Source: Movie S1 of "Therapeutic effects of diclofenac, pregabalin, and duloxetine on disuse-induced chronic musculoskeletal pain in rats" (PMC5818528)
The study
The authors immobilise one hind limb of male Sprague Dawley rats in a plaster cast for two weeks, which leads to lasting muscle hyperalgesia, and test how pain-relieving drugs act on it at different times after cast removal. Most drugs are given by mouth; the opioid receptor agonist DAMGO is injected intrathecally by lumbar puncture.

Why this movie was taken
It is a preliminary experiment for choosing the intrathecal injection volume. 1% Evans blue dye (a blue tracer) was injected by lumbar puncture between L4 and L5, and the medullary (spinal) cavity was filmed at high magnification in colour through an opening between the spinous processes of Th13 and L1. Volumes of 10 and 20 µl were tested; it is not stated whether the file shows one or both. Single view; the rat's treatment, frame interval, playback speed and scale are not given.

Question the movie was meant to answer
Does dye injected at the lumbar level appear in the exposed part of the spinal cavity, and if so, when, where and how does it spread?

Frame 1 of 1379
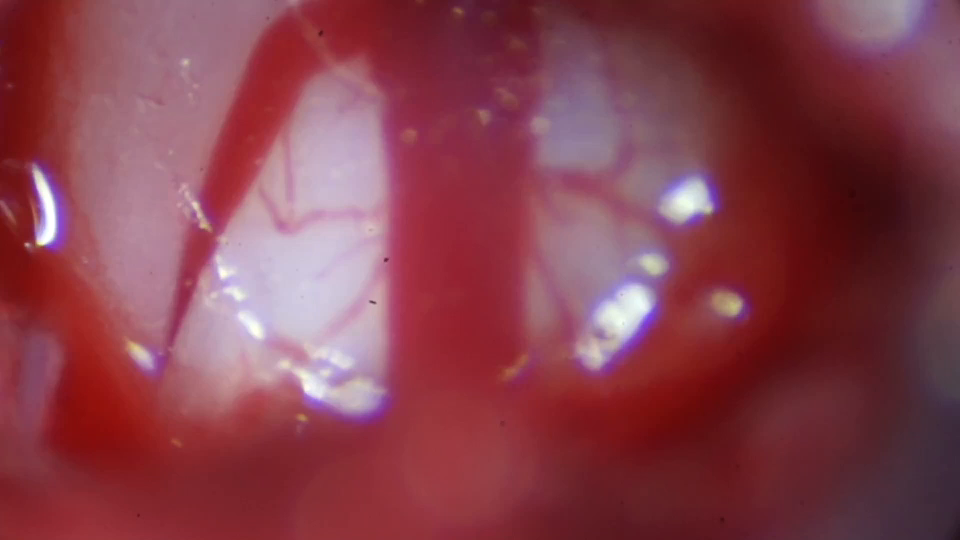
The exposed cord lies in cerebrospinal fluid (CSF), held between the pia on its surface and the arachnoid lining the dura. In rats, the Th13–L1 vertebrae lie roughly over the lumbar enlargement, whose dorsal horns receive hind-limb input. Intrathecal DAMGO must reach opioid receptors there, and the dye tests whether fluid injected at L4–L5, around the cauda equina, travels far enough rostrally. The injected volume should displace CSF along the canal, while pulsations from heartbeat and breathing mix it. Evans blue also binds albumin, but normal CSF contains little protein, so much of it probably moves as free dye.

The cord appears to be in its baseline state, with no distinct dye front. Its pale dorsal surface, bright because myelin scatters light, is still visible beside a broad midline vessel, most likely the dorsal median vein. An oblique, tapering vessel joins it, probably a radicular or surface vein, and finer pial vessels run laterally. The vessels look blood-filled, but one frame cannot show flow. A faint bluish cast on the cord near one end of the opening could be lighting or early dye, so later frames must decide. Blood-covered tissue borders the window, and the frame does not reveal which end is rostral.

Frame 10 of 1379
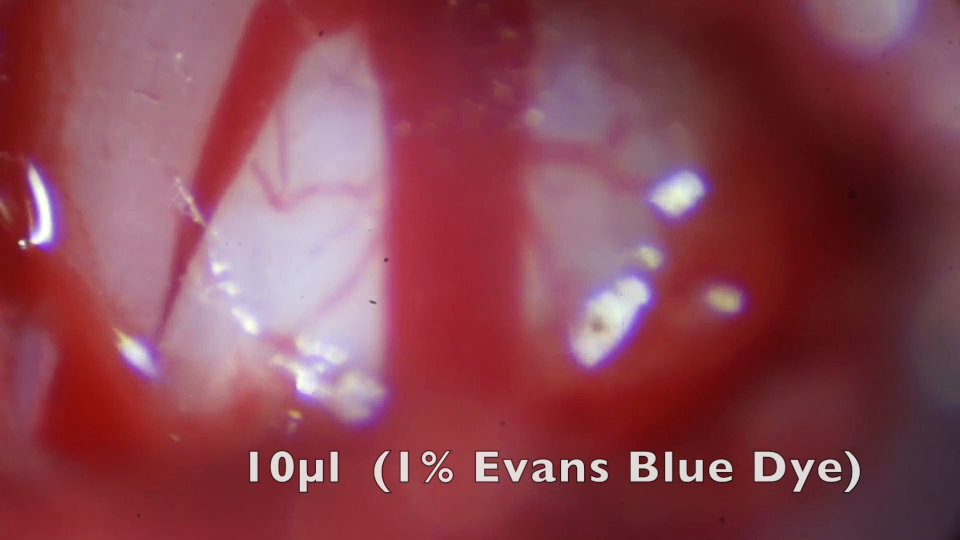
The spinal cord and its pial vessels shift together a short way along the canal, while the blood-covered rim of the opening stays almost still. The fine branches beside the midline vein move the most, in one direction, and slow toward the end of the interval. Breathing could cause this by changing venous and CSF pressure and moving the spine. A pressure pulse from the injection is also possible, but the movie does not show when the injection happens. A return stroke would favour a rhythmic cause.

No dye front has appeared. The pale cord keeps its contrast, and the bluish cast near one end neither deepens nor spreads, so it gives no evidence of arriving dye. The vessels stay blood-filled, with no visible sign of collapse or blanching. The caption identifies this as the 10 µl test, so any dye that appears in this segment will show how far that smaller volume reaches.

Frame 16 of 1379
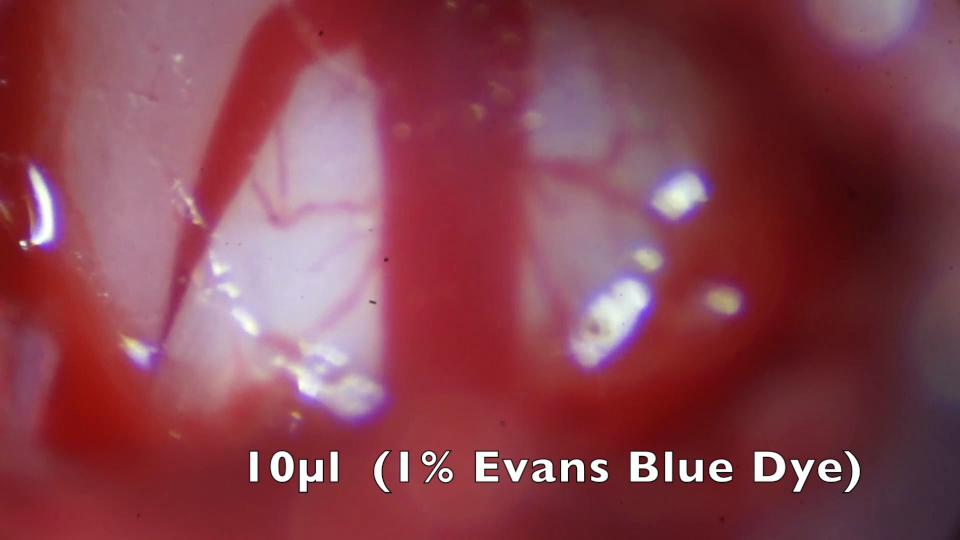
The cord is now returning from the stroke it has just made, as expected if the motion is a cycle rather than a single push. Pial branches on both sides of the midline vein travel back the opposite way and recover roughly three-quarters of their displacement, quickly at first and then more slowly. They keep their spacing and pattern as they shift, so the surface is probably moving as a unit rather than individual vessels stretching, while the blood-covered rim barely moves. The junction of the oblique vein travels with the cord, but its tapering end moves much less, as expected if this vein runs from the cord surface out toward the canal wall.

A fast stroke followed by a slower return fits a breathing-linked change in venous and CSF pressure. One out-and-back movement cannot prove rhythm, and an injection pulse followed by recoil could look similar. The branches also look crisper, perhaps because the cord slowed or came back into the focal plane, so this says little about blood flow.

No dye front is visible: the cord stays pale between its vessels, without a new, spreading blue stain.

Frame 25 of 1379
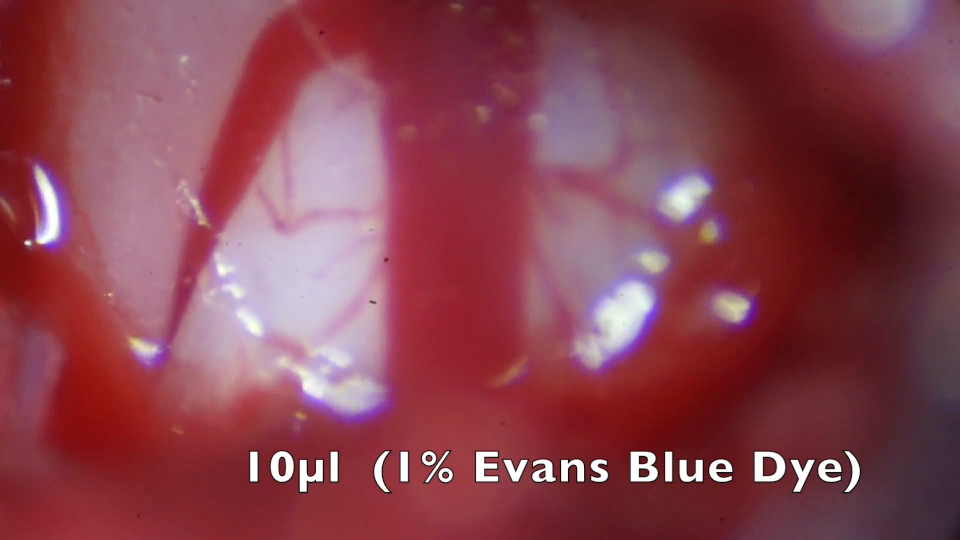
The cord finishes returning to its resting position and then stays there, so the early movement is one out-and-back stroke followed by a rest. The last part of the return is a small quick step in mid-interval. The wound margin and the tissue beyond the oblique vein shift slightly sideways in the same step, so the cord is not moving alone: the spine or the whole animal moves a little too. The pial branches on both sides of the midline vein still keep their pattern, so the cord surface continues to move as a unit. Breathing that moves the spine and changes venous and CSF pressure is the likely cause, though a touch to the animal or recoil after an injection pulse could do the same. A single stroke does not yet establish a regular rhythm.

The fine vessels on the side farther from the oblique vein look sharper, probably because the tissue moved closer to focus rather than because they filled. The lilac tint of the cord beside them shows no advancing edge, so there is still no evidence that dye has arrived.

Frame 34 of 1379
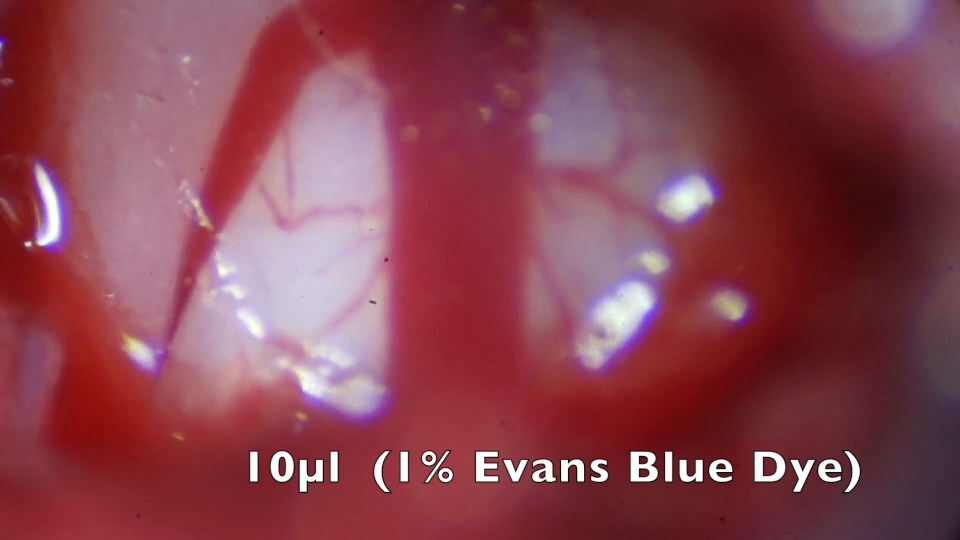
The cord is at rest here, between strokes. It holds position for most of the interval; late on, the pial branches on both sides of the midline vein shift slightly sideways, but the rim and the tissue beyond the oblique vein shift the same way by nearly as much. Most of this small movement therefore belongs to the whole preparation, not to the cord moving inside its CSF space. In the last frames the cord just begins to move along the canal again, in the same direction as the first stroke, which would fit the start of a second cycle. It is still too small to separate breathing from an injection pulse. Any added sharpness of the branches may come from focus or the wet film rather than from vessel filling.

The cord between the vessels remains pale, and its lilac tint neither deepens nor gains a moving edge. The 10 µl dose therefore still shows no dye at this level, but because the injection time is unknown, this does not yet show that it fails to reach here.

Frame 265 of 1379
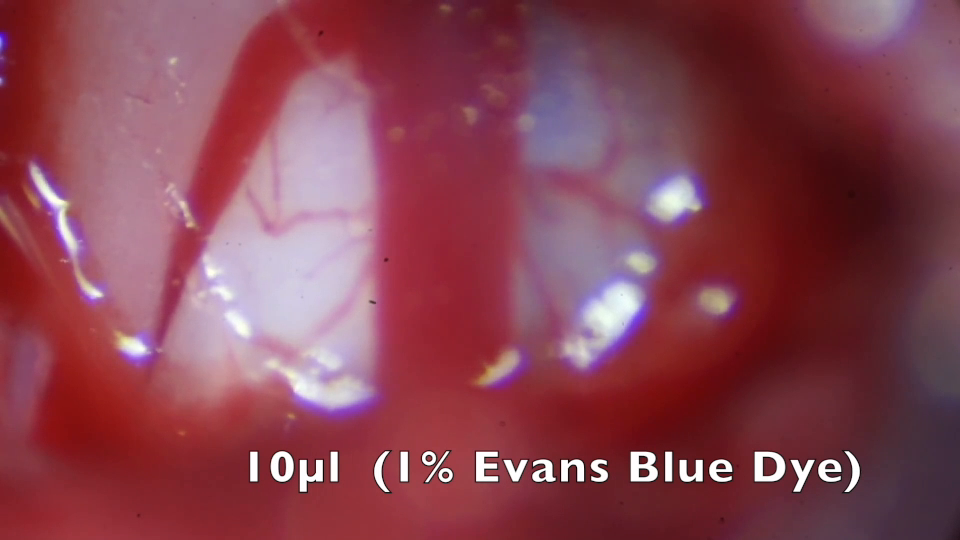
Dye has probably begun to enter the CSF over this part of the cord, mainly on the side of the midline vein away from the oblique vein. The cord there has turned gradually from pale lilac to blue-grey, most strongly beside the midline vein near one end of the opening. The tint persists through the cord's movements, while the opposite side and the tissue beyond the oblique vein keep their colour, so a general lighting change is unlikely. Local shading or a change in the wet film, whose reflections have also shifted, could still contribute.

If this is dye, the one-sided stain suggests that it entered along one side of the subarachnoid space and hasn't yet mixed across the midline. The 10 µl dose would then reach this level, though thinly and without a sharp front.

The cord has meanwhile repeated the same brief stroke and return about every 33–34 frames. This regularity favours breathing, natural or by ventilator, over an injection pulse as the cause of the strokes. The midline vein keeps its resting width and the finer vessels stay blood-filled, so there is no visible sign of compression.

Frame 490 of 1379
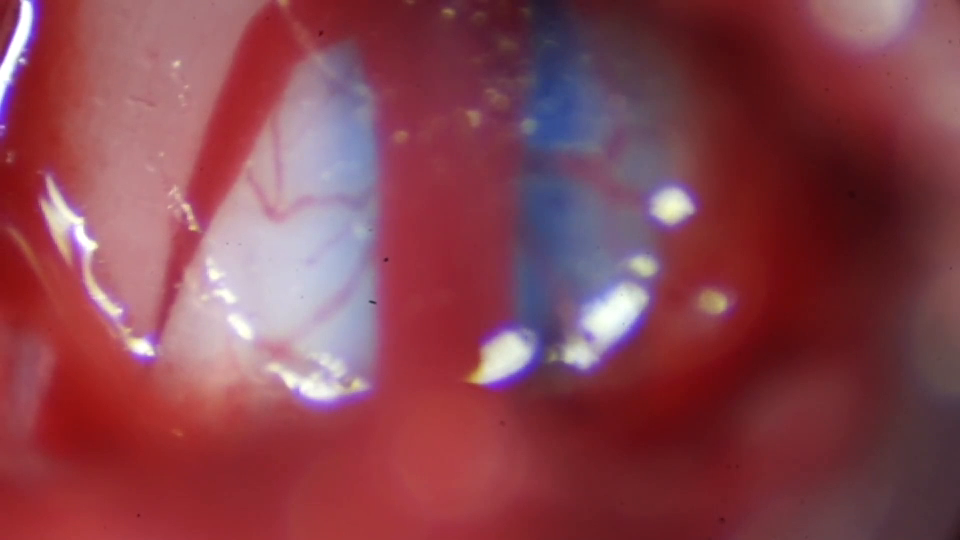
The injected dye has clearly reached the CSF over this part of the cord, and it came as a surge, so the earlier blue-grey tint was probably its dilute leading edge. The side away from the oblique vein deepened from about frame 277; the other side tinted about 20 frames later, and both jumped to blue within some ten frames around frame 310, less than a third of a stroke cycle. The tissue beyond the oblique vein barely changed in that step, so lighting does not explain it. At frame 307 a dark fringe briefly covers or indents about a third of the midline vein's width, then clears. A bolus of fluid driven by the injection probably lapped over the vein or pressed on it, although the injection itself is not seen.

The two sides then diverge. Near the oblique vein the stain fades from about frame 330, while beside the midline vein it is deepest near frames 375–400 and has since weakened to the narrow band left now. The other side has thinned only slightly and keeps a strong band. The dye probably follows a deeper CSF channel beside the vein, with arachnoid strands slowing sideways mixing.

With each stroke the band fades and then deepens, so much of the dye is still in mobile fluid, although tilt and focus may contribute. Apart from the brief event, the vein keeps its resting width. If this is still the 10 µl test, that dose reaches the window, unevenly.

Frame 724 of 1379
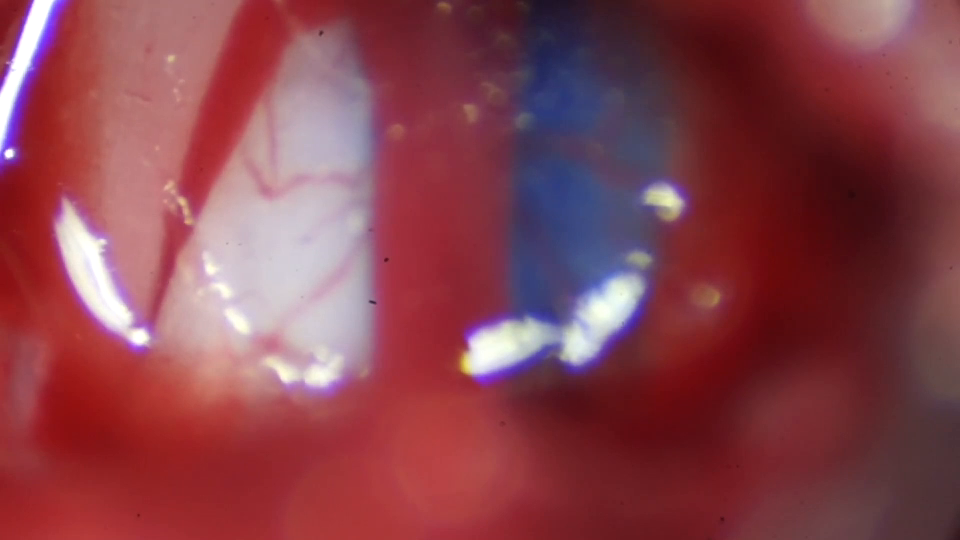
Dye has reached the more stained side of the cord in a second step. From about frame 493 to 550, over one to two strokes, the band beside the midline vein darkened and broadened into a deep stain almost to the rim of the opening; it has lightened slightly since. A second parcel of dyed CSF probably moved up the canal, from further injection or from dye held lower down. The pial branches there look veiled, as expected if the dyed fluid lies over them in the subarachnoid space.

The opposite side has instead kept losing dye and is nearly back to pale lilac, with only a faint tint beside the midline vein, even at a matching point in the stroke. The loss was gradual and almost complete by about frame 650. The surrounding unstained tissue has also turned redder, so a camera colour adjustment exaggerates it, but the contrast between the midline band and the cord farther out has almost vanished, so real clearance is likely. Fresh CSF probably diluted the dye or carried it away. The midline vein and arachnoid strands may be keeping the two sides partly separate.

The cord still makes one brief stroke and then rests, with the stain paling and recovering each time, so much of the dye remains mobile. If this is still the 10 µl test, delivery to the two dorsal horns could be unequal.

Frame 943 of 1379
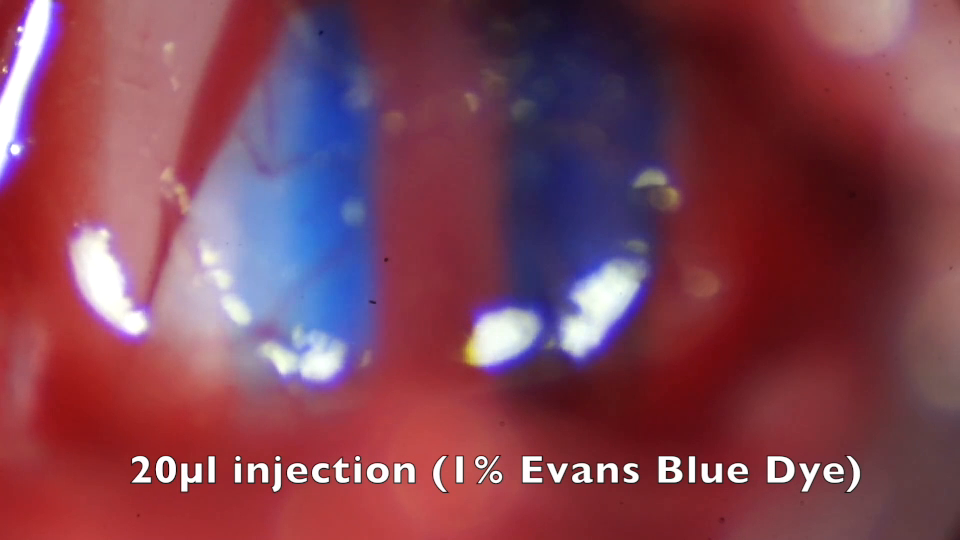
The 20 µl injection now captioned has brought dyed CSF over both sides of the cord. The side already stained darkened first, at about frames 735–760, until its pial branches almost disappeared. The pale side followed from about frame 775: Evans blue filled a band beside the midline vein by roughly frame 875 and is still spreading outward, fading toward the oblique vein. This order fits dye travelling along the canal near the midline and spreading sideways more slowly. The midline vein also looks duller and more purple, probably because a thin dyed layer covers it, although camera colour balance could contribute. It keeps its resting width, so the larger volume has not visibly compressed it.

The matching vessels indicate the same animal, so leftover dye adds to this dose and the two volumes aren't a clean comparison. The stroke rhythm runs on without a break as the caption changes, and the pale side had cleared gradually beforehand, so the film gives no sign of a long unfilmed pause between the two tests. The brief stroke and longer rest continue, so the extra fluid hasn't abolished the breathing-like motion. Both dorsal horns now lie beneath dyed CSF, but penetration into them is not shown.

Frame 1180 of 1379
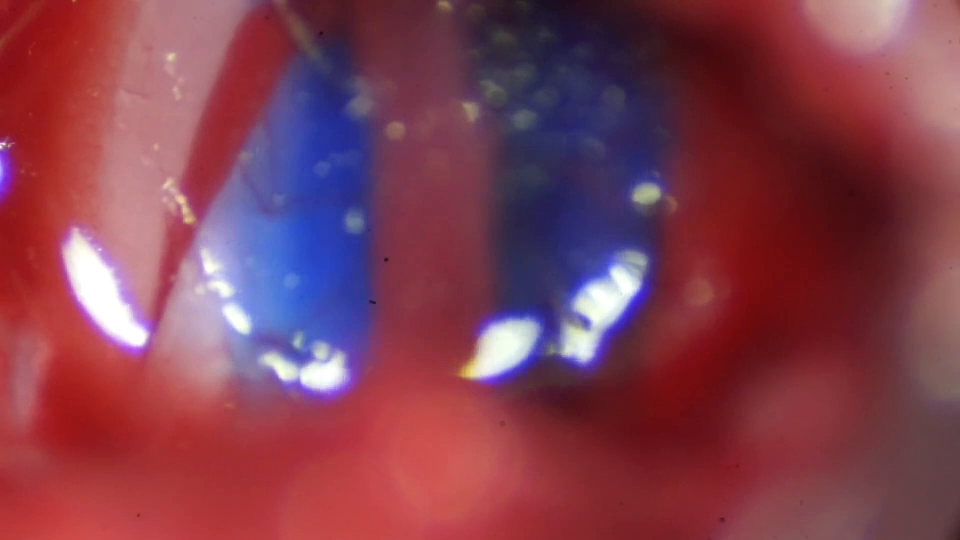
The dyed CSF has finished spreading sideways across the side nearer the oblique vein. Evans blue was mostly a band beside the midline vein with a pale margin; it reached close to the oblique vein by about frame 985 and has stayed level since, leaving only a thin pale strip near the vein's tapering tip. Continued arrival along the canal and breathing-driven mixing probably both contributed. In Sprague Dawley rats, spontaneous breathing moved CSF tracer along the spine more than mechanical ventilation did, while faster heartbeat and higher blood pressure had little effect there [PMC8822685]. Beside the midline vein the stain stays deep through each whole stroke and rest, so this is lasting accumulation, whereas near the oblique vein it pales with every stroke and returns. The other side was already dark and changed little, so the sides are more alike, though not equal.

The midline vein stays red between the two stained areas, while the pial branches are veiled. It probably bulges close to the arachnoid, leaving little dyed fluid above it, although a dural position is also possible. The pale tissue beyond the oblique vein remains unstained, suggesting that the vein lies near the edge of the dyed compartment. Neither vein shows lasting collapse, and the cord still moves, so the added volume has not visibly stopped its motion.

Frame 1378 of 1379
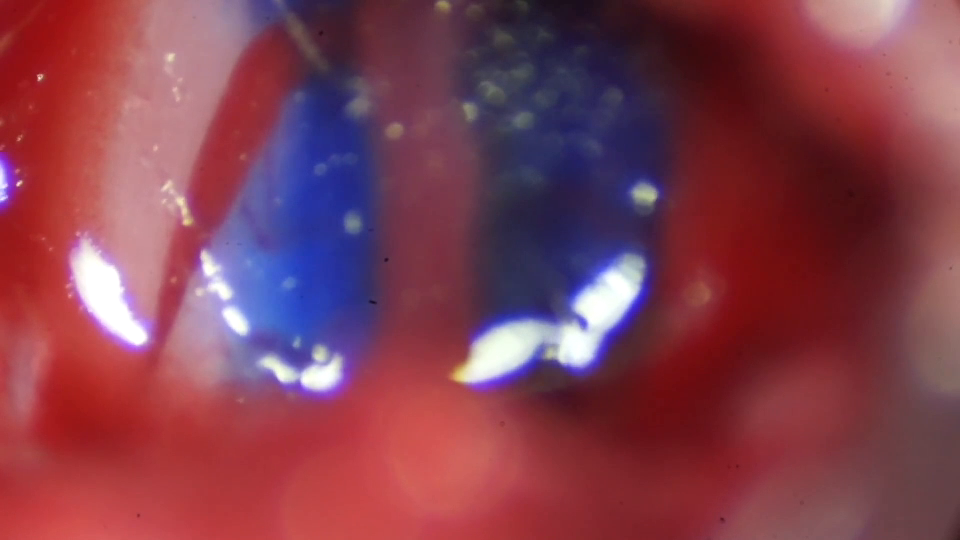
Dye delivery has levelled off, and the breathing-like cycle now mostly shifts dyed CSF back and forth. Both sides of the cord stay stained. At rest, Evans blue almost fills the pale margin beside the oblique vein and shows past that vein's broad end, and with each stroke this margin pales and then recovers. Compared rest with rest, the stain reaches no farther toward the oblique vein than at frame 1180, so the differences are cyclic rather than newly arrived dye.

The midline vein's visible band changes with the same rhythm. It widens by about a tenth during the stroke as the stain pales, then narrows more slowly as the stain deepens. Nearly all of the change is at the edge facing the more deeply stained side. In clear CSF before the dye arrived, the same stroke made the band look slightly narrower, not wider. Dyed fluid lapping over the vein's edge at rest and drawing back during the stroke therefore explains the widening better than filling of the vein. At the stroke the band is about as wide as it was at the same phase before dye, so there is still no sign of lasting compression.

The movie ends with dye over both sides and no visible washout. It does not show entry into the dorsal horns, and leftover dye still limits the comparison of volumes.

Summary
CSF surrounds the cord inside the dural sac and can carry lumbar-injected dye rostrally to the exposed Th13–L1 level. The cord makes one brief stroke, returns and rests about every 33–34 frames throughout, without a break. This regularity suggests breathing. If playback is 30 frames per second and real time, the rate would be about 54 per minute, close to the 50–55 breaths per minute reported in anaesthetised rats [PMC8822685].

In the 10 µl segment the cord is pale at first, and a faint stain builds on the side away from the oblique vein by frame 265. Near frame 310 both sides turn blue within about ten frames; unstained tissue nearby hardly changes, so this is not a camera effect. The side near the oblique vein then clears, almost completely by about frame 650, while the other deepens again at frames 493–550.

Under the 20 µl caption, the stained side darkens from about frame 735 and the pale side fills from about frame 775, midline first. Dye nears the oblique vein by about frame 985 and then stays level, shifting with each cycle. Spread probably combines injection-driven displacement with pulsatile mixing. Absolute times are unknown.

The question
Yes, dye appears in the exposed spinal cavity. The movie answers where and how it spreads fairly well, but when only in frames, because neither injection's onset nor the frame interval is given.

With 10 µl, dye is absent at frame 25, probable at 265 and clear on both sides by about 313, but lasts mainly on one side. With 20 µl, it covers both sides by 943 and persists to 1378. It is deepest beside the midline vein before filling sideways. The authors' legend judges 10 µl insufficient and 20 µl sufficient. The movie agrees that coverage is fuller with 20 µl, but 10 µl does reach this window.

Leftover dye and one animal prevent a clean comparison. Drug entry into the cord is not shown.

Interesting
First, dye clears from one side but not the other (frames 330–724). Arachnoid strands or the midline vein may restrict crossing, though needle position could bias entry. I am confident of the asymmetry, not its cause. Repeating injections with left and right needle offsets, then sectioning the cord, would test this.

Second, at frame 307, as the dye surges in, a dark fringe covers or indents about a third of the midline vein's width, then clears. It may mark the injection's pressure pulse. Confidence is high for the event, low for its cause. Recording syringe movement and CSF pressure, with a clear-saline injection as control, would separate dye cover from compression.

Third, late in the movie the midline vein's visible band is narrower at rest (about 15% at half-contrast, more with stricter colour limits) and widens with each stroke, whereas in clear CSF it narrowed slightly with each stroke. Moving dyed fluid over its edge explains this better than vein filling or compression. Confidence is moderate. Labelled-plasma vein width with respiration recorded would test it.

